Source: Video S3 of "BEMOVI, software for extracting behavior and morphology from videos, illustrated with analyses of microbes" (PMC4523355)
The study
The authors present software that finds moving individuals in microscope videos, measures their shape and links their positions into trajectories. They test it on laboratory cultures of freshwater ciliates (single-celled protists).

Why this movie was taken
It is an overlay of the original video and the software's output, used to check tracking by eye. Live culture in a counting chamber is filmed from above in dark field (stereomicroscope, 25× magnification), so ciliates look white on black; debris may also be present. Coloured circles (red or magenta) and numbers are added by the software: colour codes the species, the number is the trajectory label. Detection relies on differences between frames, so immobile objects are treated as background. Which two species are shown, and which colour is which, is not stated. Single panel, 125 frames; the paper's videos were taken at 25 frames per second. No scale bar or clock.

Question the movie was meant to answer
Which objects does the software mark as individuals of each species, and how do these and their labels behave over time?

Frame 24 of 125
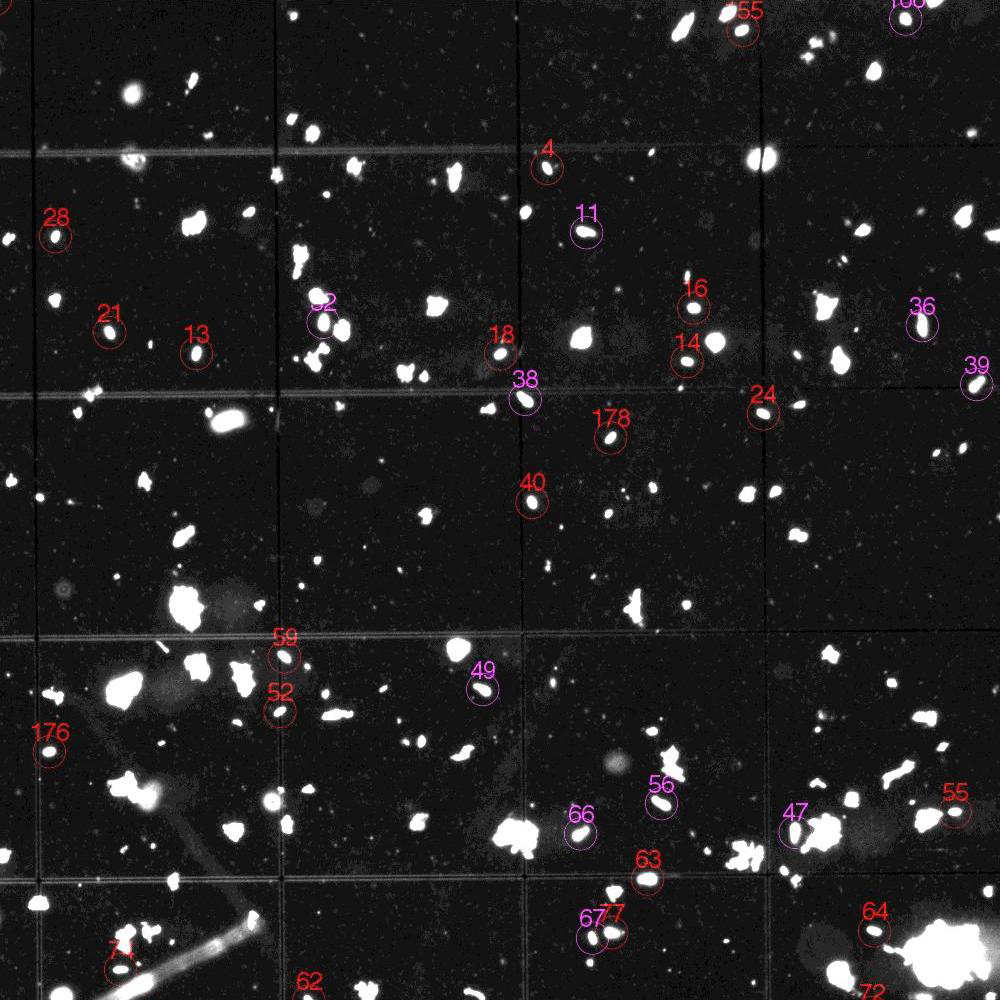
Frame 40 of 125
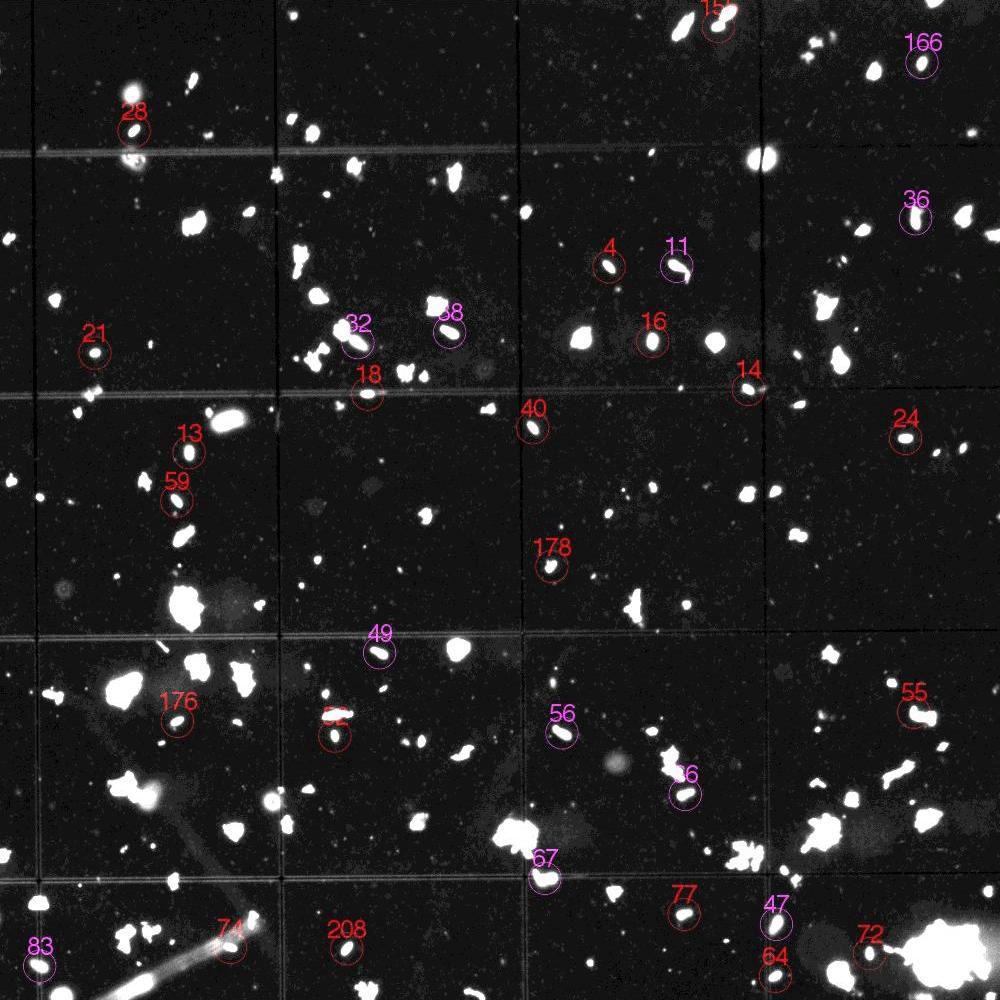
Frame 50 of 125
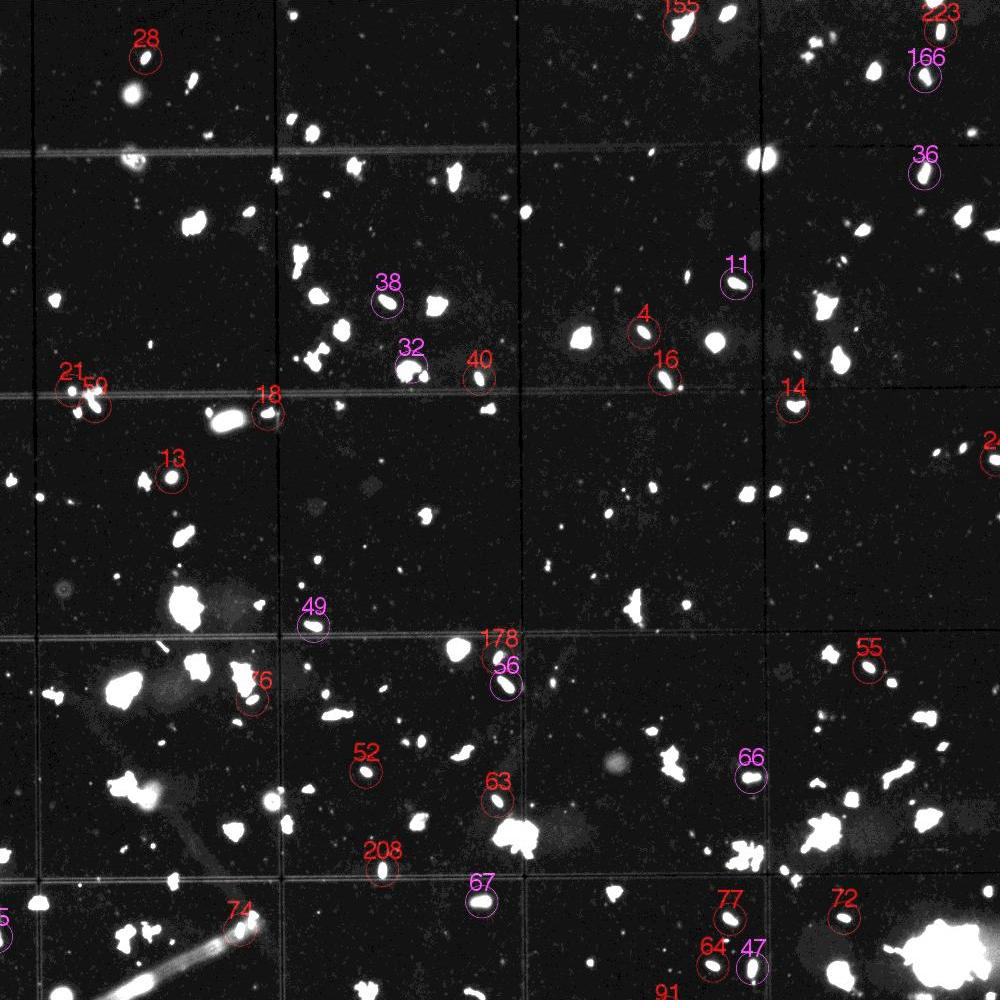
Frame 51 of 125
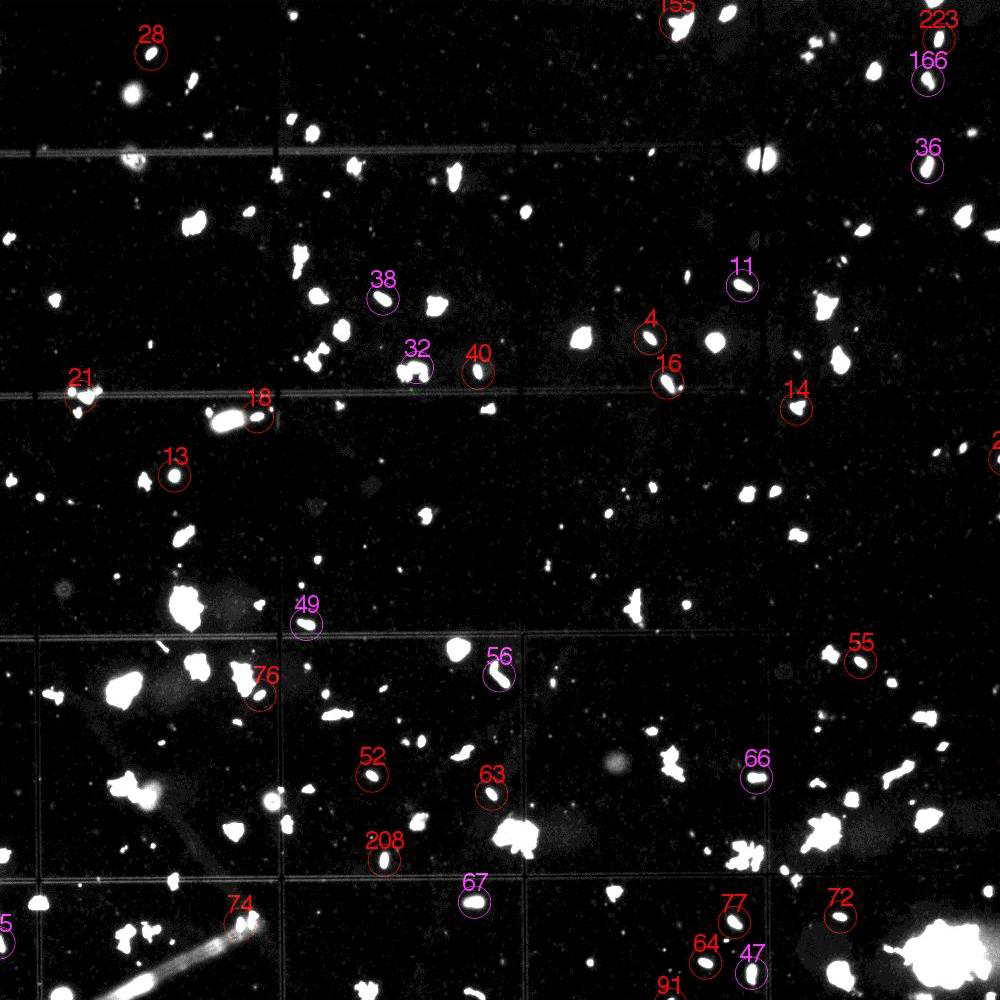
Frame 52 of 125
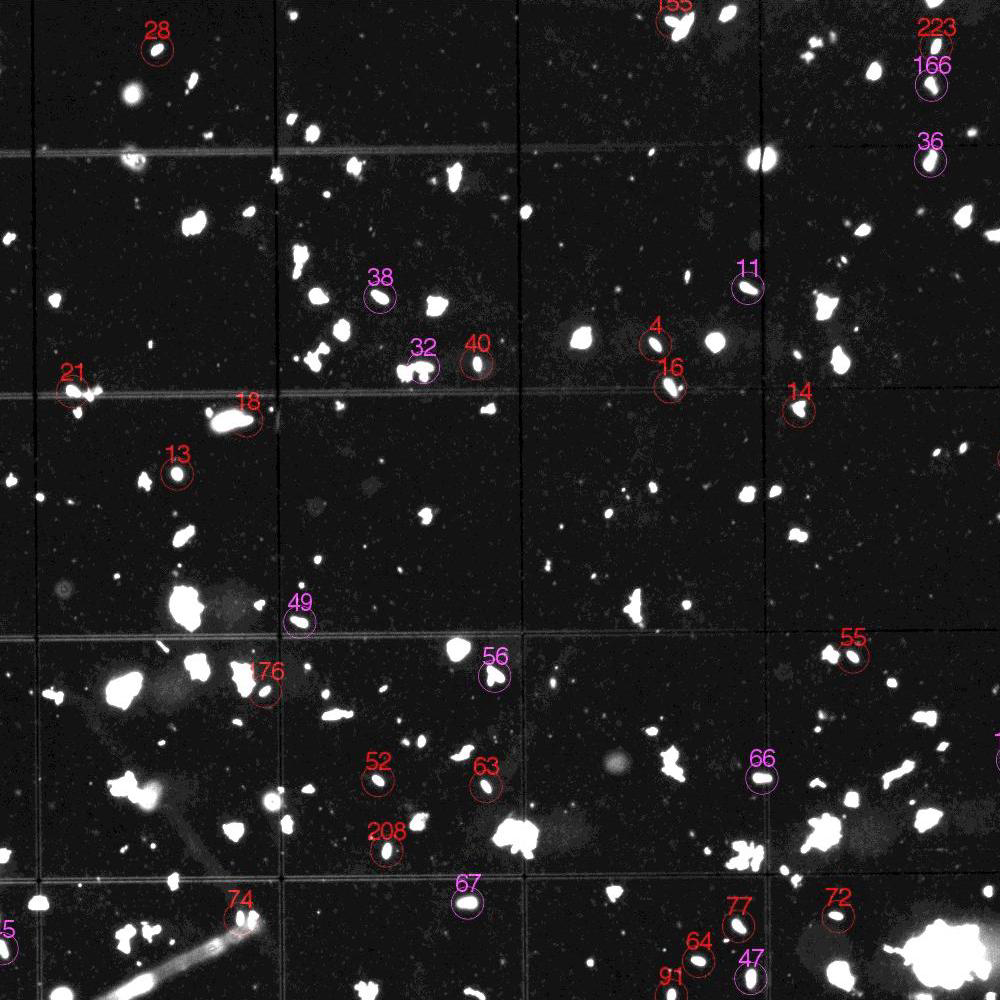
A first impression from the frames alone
Weaving looks periodic: about 0.5 s per cycle in the faster small cells and about 1 s in cell 40. Seen: the track of 24 is a staircase. It runs straight near frames 15-18, 25-32 and 39-43 and steps sideways between, and its long axis lies along the track on the flats and tilts on the steps. Cell 178 does the same about every 14 frames (axis upright near 15-18, 29-32 and 43, tilted near 24-25 and 39). Cell 13 sways about every 14-17 frames. Cell 40 reaches one side near frames 34, 57, 88 and 112, roughly every 23-31 frames. Axis and path change together, as expected for the helical swimming known in ciliates. Inference: the movie holds a measurable helix period, which may separate cells or species where size and speed overlap. Positions were read by eye and few cycles are covered.

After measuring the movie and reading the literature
Some swimming ciliates weave with a regular rhythm
In one short recording, 9 of 16 ciliates that could be tested swung their bodies in a rhythm more regular than random wandering, about every half second in fast small cells and about every second in some slower ones, as expected for corkscrew swimming.

Limits first. There is one recording: Videos S1 and S2 are the same footage, so nothing here is an independent repeat. Of 43 tracked cells, 16 swam long enough in the clear to be tested. In 9 of those 16 the body axis swings more regularly than in smoothed random walks, where about one would be expected by chance. Only one, cell 24, survives correction for 16 tests, and side-to-side position alone passes in only 2 of 16. The group result is firm; most single cells are not proven.

What is seen: most ciliates swim like a corkscrew, and from above a corkscrew looks like a wave. In raw footage, cell 24 swings every 12 frames in both axis and path. Cell 178 swings its axis every 12 frames and cell 40 about every 26, but their paths alone do not pass. Cell 13 sways at the stated interval, then turns, and fails. At 25 frames per second these rhythms are about 0.5 s and 1 s, as the reader said. Thirty-three still debris particles wobble by 3 degrees at most, and drift is negligible.

What is inferred: a helix. Axis and path keep a fixed phase, but so would any cell swimming along its own length. Better evidence is that red cells weave faster when they swim faster, also within single cells (45 cycles, 15 tracks), so distance per cycle varies less than period. Tetrahymena tracked in three dimensions couples rotation to speed (PMC8531007). Rolling, depth and cause are untested.

Does the rhythm separate species where speed overlaps? Weakly. Magenta cells are slower at 6-8 pixels per frame (7 against 10 tracks, p=0.024), but 4 of 10 red cells fall in the magenta range and the difference fades in narrower bands (p=0.12 and 0.18). Labels are software guesses that may use movement. Between individual red cells there is more spread than speed explains (p=0.0006), including two slow weavers, tracks 12 and 22. Whether they are another species, another state or chance is open.

No figure of the source paper, nor its supplement, shows a rhythm, and the text search found none. A related paper used wavelets and sinuosity to sort ciliates (PMC4682988). What is left as new is small: ordinary tracking video carries a weaving period for some cells. Longer videos of single-species cultures would decide whether it is useful.

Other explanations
1. Random smooth turning mistaken for rhythm: about 5% for the group of 9, but not excluded for most cells singly (1 of 16 survives correction), nor for cell 13.
2. Drift, overlay or tracking artefact: about 1%. Drift <0.1 px, raw footage, 33 still debris particles. Grey-level jumps in S3 are display scaling, absent in S1.
3. Flat weaving without rolling: about 5%. Untestable in one 2D view; disfavoured by known ciliate biology.
4. For the red/magenta difference: chance, cell size, or labels partly based on movement (the paper's classifier used movement): together more likely than a species-specific period, about 65%.
5. For slow red cells 12 and 22: a misclassified species, individual state, or chance. Cannot tell. The paper's matrix has 19% of C. campylum called Tetrahymena even with movement traits. My ring-colour reading disagreed with the label-based colour for six tracks, mostly from faint rings; only track 24 was reassigned.

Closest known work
Nearest: PMC8531007 (opened). Same: helical ciliate swimming, rotation coupled to speed, pitch (129 µm) robust to speed. Differs: 3D bead tracking in pure cultures. If the 243 px grid here is 1 mm (inferred), red cells advance about 340-470 µm per cycle, so the pitch does not match their Tetrahymena.
PMC4682988 (opened by keyword): ciliate classification using sinuosity, meandering, turning angle and wavelets of distance travelled. Same aim; no helix period in the passages returned.
PMC4541324 (opened by keyword): Paramecium sinusoidal tracks as helical swimming.
PMC8187229 (abstract only): simulated helical ciliate swimming.
Left as new: only that some cells in ordinary 25 fps BEMOVI video show a readable weaving period, with cell-to-cell spread.

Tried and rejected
Lomb-Scargle against random walks: mostly negative, because random walks also peak at long periods. Lateral position as independent proof: 2 of 16. Species separation at matched speed: not robust to the speed band. Earlier figures from overlapping cycles (79% of variance explained by cell) were replaced by non-overlapping cycles (69% against 32% by chance). Axis swing larger than heading swing in fast cells: heading is damped to 0.61-0.71 by my filter. Further searches found no paper sorting ciliates by helix period.

